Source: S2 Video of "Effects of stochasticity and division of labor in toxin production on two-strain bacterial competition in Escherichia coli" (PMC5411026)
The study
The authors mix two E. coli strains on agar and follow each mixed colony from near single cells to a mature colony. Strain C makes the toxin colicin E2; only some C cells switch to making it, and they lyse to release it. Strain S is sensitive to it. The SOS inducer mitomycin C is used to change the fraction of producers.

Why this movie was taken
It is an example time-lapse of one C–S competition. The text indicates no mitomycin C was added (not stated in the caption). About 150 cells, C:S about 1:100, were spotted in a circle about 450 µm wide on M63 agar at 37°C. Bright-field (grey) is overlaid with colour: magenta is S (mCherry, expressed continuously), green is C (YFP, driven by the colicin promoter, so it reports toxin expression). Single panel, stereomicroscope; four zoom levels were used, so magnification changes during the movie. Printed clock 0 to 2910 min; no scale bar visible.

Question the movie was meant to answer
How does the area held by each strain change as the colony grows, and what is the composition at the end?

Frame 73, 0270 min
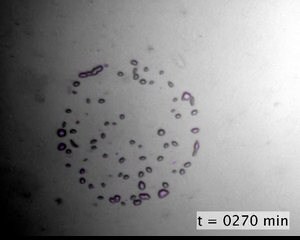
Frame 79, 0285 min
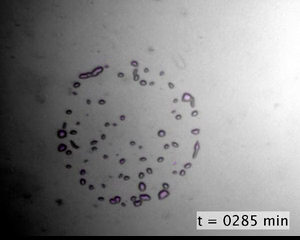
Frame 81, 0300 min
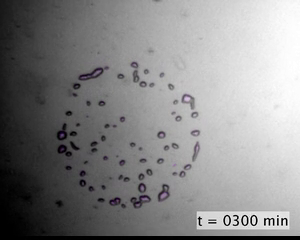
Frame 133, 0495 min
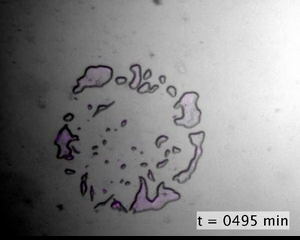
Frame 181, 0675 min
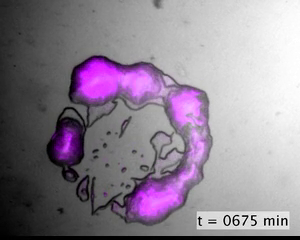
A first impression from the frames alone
The arrest has the wrong geography for toxin spreading from the visible C lineage: S in contact with it thrives while distant S stops. Seen: from about 270 min many isolated interior colonies stop. The mCherry-bright right-rim cluster directly against the grey arm keeps growing and layering, and later borders the YFP-positive C wedge. Established: a toxin released from a point should be most concentrated beside its source. Inference: this C lineage was probably not the source. Alternatives are toxin from another C cell that lysed completely, toxin carried over in the inoculum, protection by local cell number (toxin absorbed by many cells), or a cause other than toxin, such as surface water or isolation. This sharpens the arrest problem in the summary, which does not compare arrest with distance from C.

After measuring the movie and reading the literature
A second toxin cell, already gone, stopped growth
Most sensitive microcolonies that stopped growing lay around a tiny colony that faded away near the middle of the spot, not around the surviving toxin strain at the right edge; the source paper already says there were two toxin cells and that one released its toxin early.

What could not be tested comes first: no file shows toxin, or a toxin-null or S-alone time-lapse, so the cause of the arrest is inferred. What can be tested agrees with the first reader, and the source paper already gives the reason.

In this one colony, sensitive (S) microcolonies inside the spot stop while S touching the future toxin-strain (C) wedge thrives. The right-rim C is a grey body beside a bright S cluster; both enlarge. Within about 100 um of it, 0 of 5 measurable colonies had stopped in frames 77-93. Growth falls slightly with distance from it, but a similar trend exists before the arrest, so that trend alone proves little.

From growth rates only, I searched for the point that best explains the arrest. Before about 225 min no point does. Afterwards the best points are (142,116) and (142,110) px, rank correlations 0.54 and 0.69 against chance limits near 0.35. Close by, at (147,116), is a small colony that peaks at about 135 min and then fades while colonies compared with it gain contrast; it fades most of 76. In frames 77-93, 5 of 6 colonies within 25 px of it had stopped, 4 of 9 at 25-40 px, 4 of 18 at 40-60 px and 0 of 17 farther away. Local release of a diffusing toxin by a cell that then disappears would look like this. That fading is lysis, and the agent colicin E2, is untested.

Some results go against a clean story. The fits sit up to 11 px off the faded colony, towards the spot centre. Centre distance also correlates with growth; it adds nothing once distance from the faded colony is allowed for, while the reverse effect stays between 0.20 and 0.53 depending on analysis. In S4, where nearly everything stops, distance from the marked C cells explains little; in S1 it does (0.29-0.49). S3, without early release, shows neither interior arrest nor a fading object (0 of 93).

S2 Fig row B is this experiment. It circles two C cells, at the right rim and at the fading colony; the legend says one switched early, killing neighbouring S, while the other replicated and coexisted. The Methods say some C cells were deduced from later toxin effects, so that circle need not be independent; the fading is a separate sign. Figs 1, 2 and S4 add no distance plot.

What remains is a distance measurement and a weak, unreplicated hint that larger colonies withstand release better. The finding is correct, ordinary and already explained in print.

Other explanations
Toxin from the right-rim C as main cause: 0 of 5 colonies within 30 px of B stopped v 5 of 6 within 25 px of A, and the fitted source is elsewhere. About 1%.
Central position, crowding or surface water: distance from centre also correlates (0.43, 0.49), but is about 0 (0.02, -0.02) once distance from A is allowed for, while A given centre stays 0.37 and 0.53; with an alternative centre and tracking, A given centre, colony size and neighbour spacing was weaker, 0.33 and 0.20. S3 interior does not stop. About 6%.
Protection by local cell number: area predicts growth at fixed distance from A after the fade (0.31, 0.43) but inversely before it (-0.17, -0.40). Possible modifier, not a source.
Inoculum carry-over of toxin: predicts early, uniform arrest; growth was normal (median 0.30/h) to about 225 min. About 2%.
Segmentation/illumination: the dark left side can bias a fixed gradient, not a centred one that appears with time. Below 1%.

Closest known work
Nearest: PMC5411026 (opened; source), same colony and same explanation in the S2B legend. Left over: only the distance measurement.
PMC7055308 (opened, passages): same C/S assay, release timing and outcome; this spatial case not seen in the passages read.
PMC7372221 (opened, passages): self-lysis against distance from a competitor colony, attributed to toxin diffusion; large colonies, not one lysing cell.
PMC4353708, PMC5916893, PMC5292716 (abstract openings only): single-cell colicin expression and release timing; not opened for spatial killing.

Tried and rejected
The first growth comparison (frames 61-105) counted merged rim colonies several times; redone without merges. Magenta cannot identify C early: too dim and compression-blocked. A four-movie script returned nothing; rewritten. B-centred arrest tested and failed. A second tiny object, (155.6,173.7), also lost contrast (0.69) but no source fit lands there. In S4, distance from marked C cells explained little. The S6 simulation was opened and does not show this configuration.

